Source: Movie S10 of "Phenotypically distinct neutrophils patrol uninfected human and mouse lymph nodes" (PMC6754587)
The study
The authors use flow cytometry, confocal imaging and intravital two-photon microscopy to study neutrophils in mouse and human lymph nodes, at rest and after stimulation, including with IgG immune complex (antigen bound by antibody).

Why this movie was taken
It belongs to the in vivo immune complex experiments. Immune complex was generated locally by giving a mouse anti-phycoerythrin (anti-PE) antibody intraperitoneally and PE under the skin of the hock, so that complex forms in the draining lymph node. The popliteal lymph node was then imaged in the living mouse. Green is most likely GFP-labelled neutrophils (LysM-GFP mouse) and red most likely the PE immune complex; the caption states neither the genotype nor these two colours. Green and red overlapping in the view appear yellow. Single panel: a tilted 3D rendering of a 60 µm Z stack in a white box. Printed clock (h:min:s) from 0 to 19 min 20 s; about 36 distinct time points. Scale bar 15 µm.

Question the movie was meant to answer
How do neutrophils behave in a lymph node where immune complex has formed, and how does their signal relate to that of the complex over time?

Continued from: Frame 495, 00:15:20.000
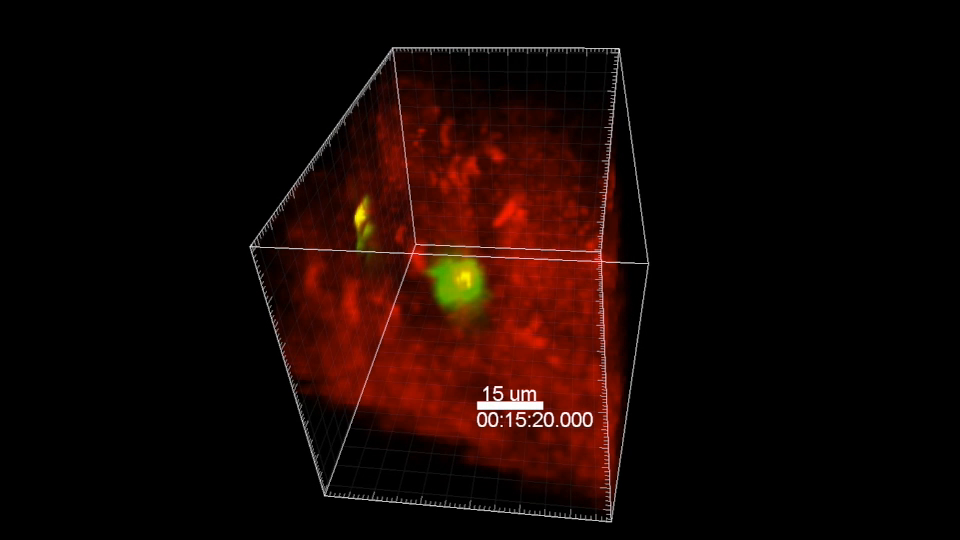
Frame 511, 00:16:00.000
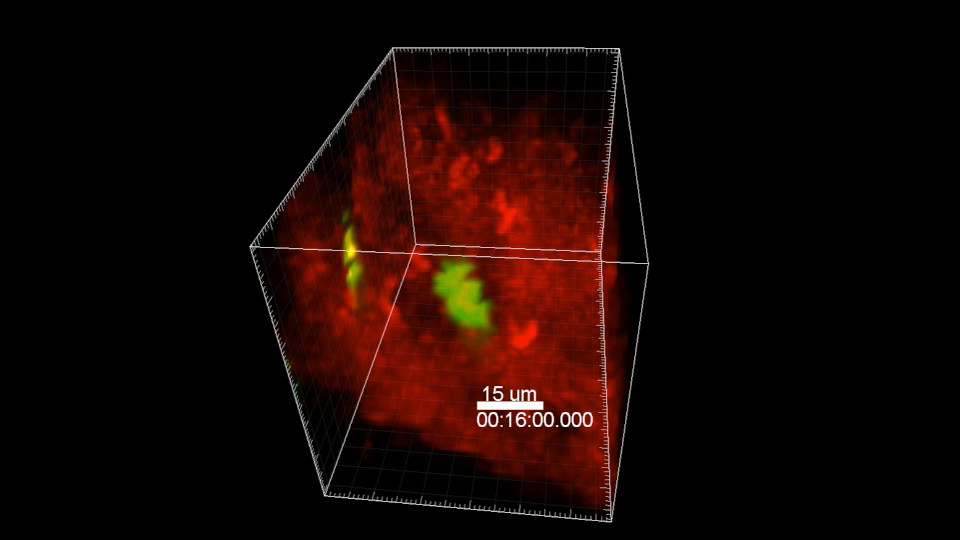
The central neutrophil group comes out of its compact state and stretches again, while its complex goes from a concentrated focus to a diffuse signal. Its rounded body becomes a ragged, lobed one about 18 by 8 µm, yet its centre moves only about 3 µm, so this is mainly reshaping: one cell extending or two sliding apart. The bright overlap focus gives way to weak, broad PE overlap along the middle. As at 14:40, rotation, a depth change or spreading of phagosomes is likelier than digestion in 40 s. One end extends toward a PE deposit that has become brighter and more compact, but a gap of several micrometres remains, so contact is not shown.

At the volume boundary, the PE-loaded neutrophil signal advances about 8–9 µm (near 13 µm/min) and lengthens into a string of fragments with two overlap spots. If these are the same cells, complex travelled with them; newly arriving loaded cells remain possible. Faint neutrophil signal also appears at another edge.

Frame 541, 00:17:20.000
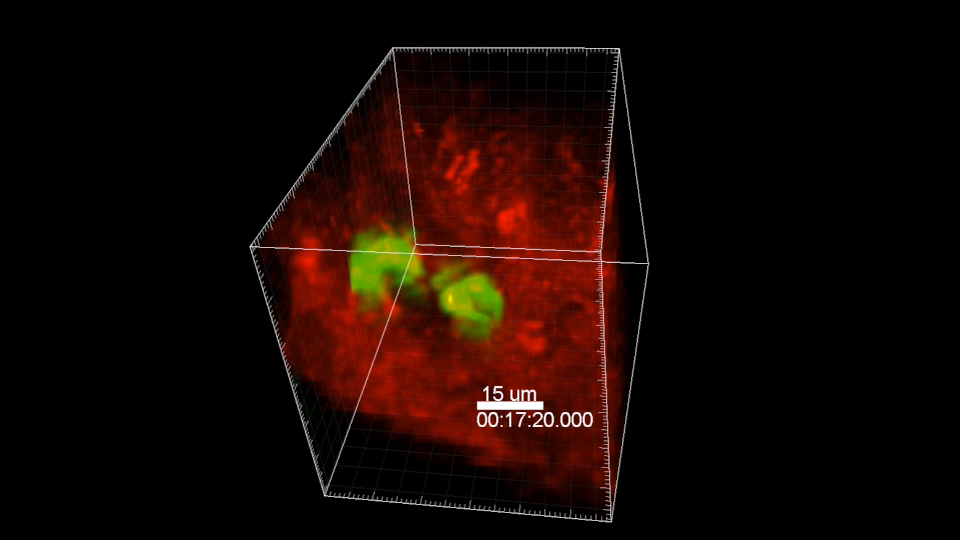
Neutrophils are now entering this tissue as a second large group and closing in on the resident one. The fragments at the volume boundary at 16:00 were probably only the exposed edge of these cells. By 16:40 they form a body about 12 by 17 µm, still cut straight by the boundary, and by 17:20 an arch about 17 by 20 µm, too large for one typical neutrophil. Their front advances roughly 14 µm in 80 s (near 10 µm/min), narrowing the gap to the central group from about 16 to 2–3 µm. Attraction between neutrophils is possible, but a shared path would look the same.

The entering cells show several discrete PE foci at 16:40, which fits phagosome-held or surface-bound complex, but only diffuse overlap by 17:20, when rotation or depth shift is likelier than digestion.

The central group stretches to about 20 µm, then rounds up while moving only 2 µm or so, with a small PE focus at each time. The deposit near its tip dims and breaks up, but without clear contact neutrophil removal is unproven.

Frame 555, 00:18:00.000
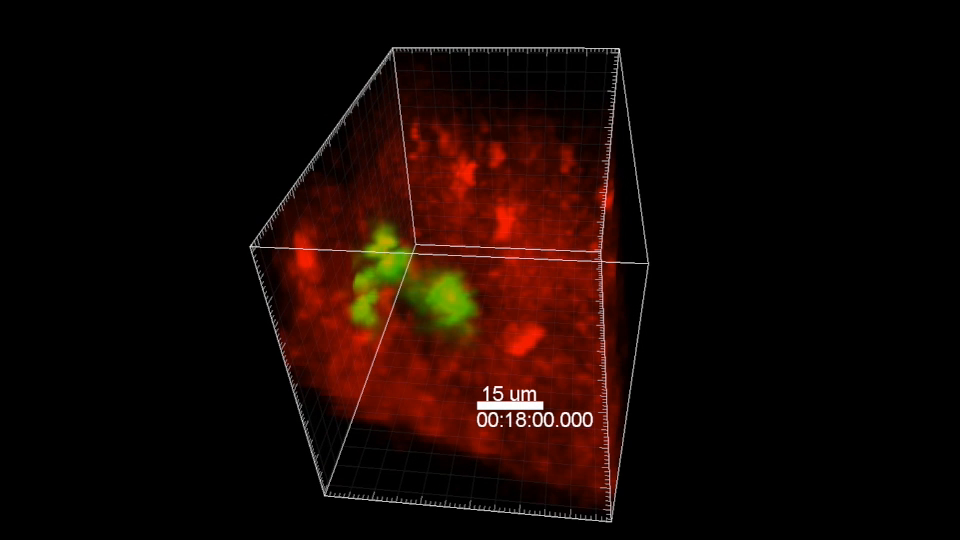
The two neutrophil groups now meet, or nearly so, mainly because the central one has turned back toward the newcomers. Its centre moves about 5 µm toward them in 40 s (near 8 µm/min), and dim GFP signal fills most of the remaining gap, though overlap in depth could mimic contact. The entering group's front does not advance further. Its arch loosens into a chain of three or four lobes, some only about 5 µm across, which fits several neutrophils separating or cells stretched between obstacles; some may have left the volume. Mutual attraction is possible, but one reversal does not establish it.

Neither group now shows complex clearly within its cells. The small bright PE focus of the central group is lost, probably through rotation or a depth shift, and no PE is marked inside either group. What remains is weak, patchy overlap, strongest in the upper lobes of the chain, which PE haze or deposit in front of or behind the cells could produce.

The deposit that broke up by 17:20 is compact and bright again as the neutrophils move away, and distant deposits brighten too, so its earlier dimming was probably not neutrophil removal.

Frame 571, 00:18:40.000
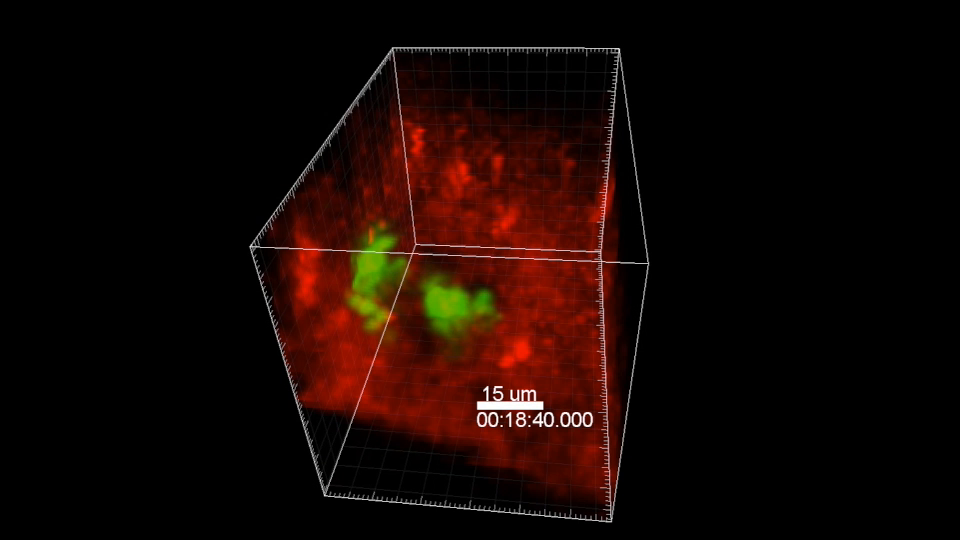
The two neutrophil groups separate again, so the meeting I described at 18:00 was brief contact at most, or overlap in depth, and attraction between them gains no support. The faint GFP bridge weakens, leaving a gap of about 4–5 µm between the main bodies. The centre of the central group's main body shifts only 1–2 µm, but a lobe about 5 µm wide emerges on the side away from the newcomers. This could be a new protrusion or a second cell sliding out.

The entering group's loose lobes regroup into a body about 11 by 13 µm with a thin tail of small lobes. As at 18:00, no PE is marked within either group, and the central one shows none above the haze, so cells that carried complex earlier can appear empty for more than one time point. Weak mixed signal in the tail and a thin PE-rich streak at the opposite end of the entering group could be surface-bound complex or deposit and haze behind the cells.

The deposit nearest the new lobe breaks into two smaller patches without visible contact. Distant deposits dim too, so a tissue or depth shift is likelier than neutrophil removal.

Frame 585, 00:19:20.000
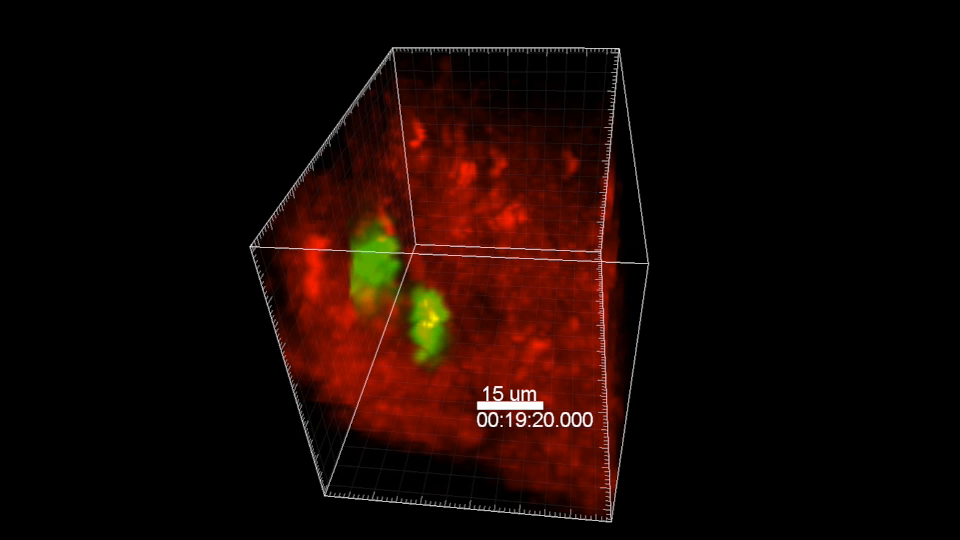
The central neutrophils turn back toward the entering group and show concentrated complex again. Their body swings from lying broadside to a slender shape about 9 by 18 µm, and its centre moves roughly 7 µm (near 11 µm/min). The lobe that emerged at 18:40 is gone, so it was probably a transient protrusion that retracted, or a cell that rejoined or left. Several bright PE foci now cluster mid-body over about 5 µm, within mostly GFP signal. This fits phagosome-held or surface-bound complex turning back into view, though a loaded cell or fresh binding is possible.

The entering group compacts to about 11 by 20 µm, its PE limited to a diffuse end and a streak along the opposite rim. The gap narrows to 2–3 µm without clear contact. The deposit near the lost lobe dims as neutrophils move away, again arguing against removal by them. Overall, the movie supports repeated, uneven association and some carriage of complex; it does not establish engulfment or clearance.

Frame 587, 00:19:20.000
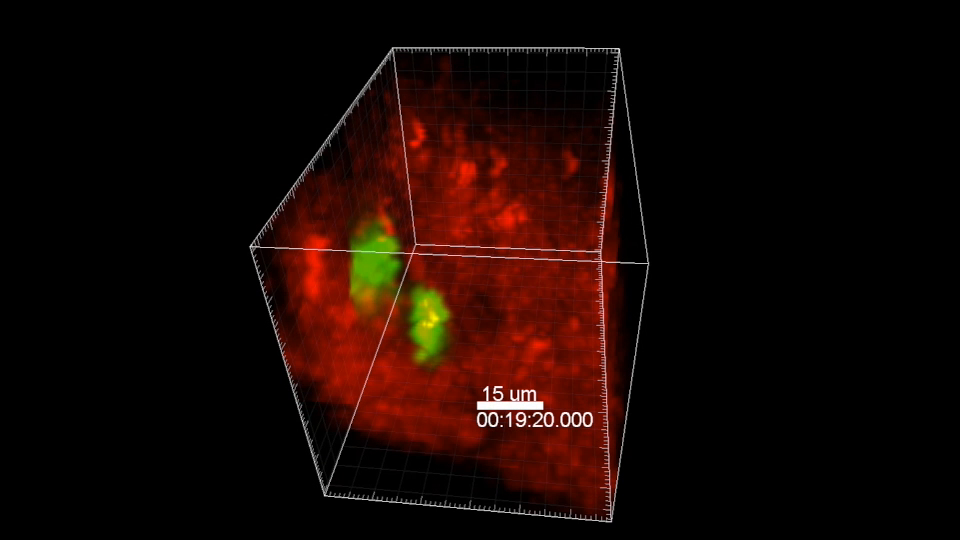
The neutrophils and the complex show no change here, because the clock still reads 19:20 and this is the same time point held to the end of the movie. The stillness therefore does not mean that the cells have arrested or that the two groups have settled into stable contact. Both groups keep the same outlines and the narrow gap between them, the PE foci stay clustered in the middle of the central group, and the resident deposits are unchanged.

The recording ends with PE marked within one neutrophil group and only weak, unmarked overlap in the other, so uneven association persists to the last time point. The authors' overlap signal places the central foci with the cells within imaging resolution. Whether that PE is inside phagosomes or bound at the surface through Fcγ receptors remains unresolved, as does whether the groups would have met.

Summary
Lymph from the hock brings PE into the popliteal node, where it should meet anti-PE IgG and form complex that resident cells probably hold. Neutrophils can bind such complex through Fcγ receptors. At 0:00 PE deposits were already present, with one neutrophil signal at the volume's edge. By 1:20 neutrophils had reached a deposit, and by 4:40 several had probably gathered there. They moved off by 6:00 with PE overlap that shifted with them. A second neutrophil, dim and without clear PE at 6:00, reached a deposit by 8:40 and carried a compact PE focus at 10:00–11:20, although a different, loaded cell could have replaced it. PE-bearing neutrophils crawled on at about 12–13 µm/min from 12:40 to 14:00, then doubled back, slowed and compacted by 15:20. Another group entered by 17:20, nearly met them at 18:00, and separated by 18:40. PE within the tracked neutrophils disappeared at 12:00, 14:40 and 18:00–18:40 and returned afterwards. One deposit cluster persisted throughout; another deposit faded out by 2:40 and was back by 6:40 without neutrophils.

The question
The movie answers this partly. Neutrophils enter, pause, bunch, stretch and crawl among PE deposits, and PE moves with some of them. The best evidence is 4:40–6:00, when neutrophils and overlap shift together away from a nearly fixed deposit, and 12:40–14:00, when PE foci advance inside a migrating group. The brightest overlap is drawn as its own signal, which the authors label complex within neutrophils, so it is more than cells and PE stacked in the view. It still cannot separate engulfed from surface-bound complex, or from PE pressed against a cell, at this resolution. Association is uneven: at 13:20 a PE-bearing group and a nearly PE-free body coexist. Clearance is not shown. Neutrophils in the study's unstimulated node also crawl, so movement alone is not a response to complex, and no movie here shows PE without anti-PE.

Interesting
First, neighbouring neutrophils differ in PE load (11:20, 13:20). This could reflect exposure time, Fcγ-receptor level or activation state. I am fairly confident of the difference, but not its cause. Single-cell tracking in larger volumes, then sorting PE-high and PE-low neutrophils for receptor staining, would test it.

Second, PE foci vanish and return within 40–80 s (11:20–12:40, 14:00–15:20). Cell rotation, depth shifts, exchange of cells or phagosome movement could explain this better than digestion and new uptake. Confidence is moderate. Faster volumetric imaging with a membrane label, plus a pH-sensitive antigen tag, could separate movement from internalisation and acidification.

Third, resident deposits change shape or brightness, and one disappears for minutes and returns, without visible neutrophil contact (2:00–6:40, 13:20–15:20, 17:20–18:00). Movement of the resident cells that hold complex is possible, but tissue or depth shifts could produce the same change, so confidence is low. Labelling CD169-positive macrophages and a fixed tissue reference, and repeating after neutrophil depletion, would test this.

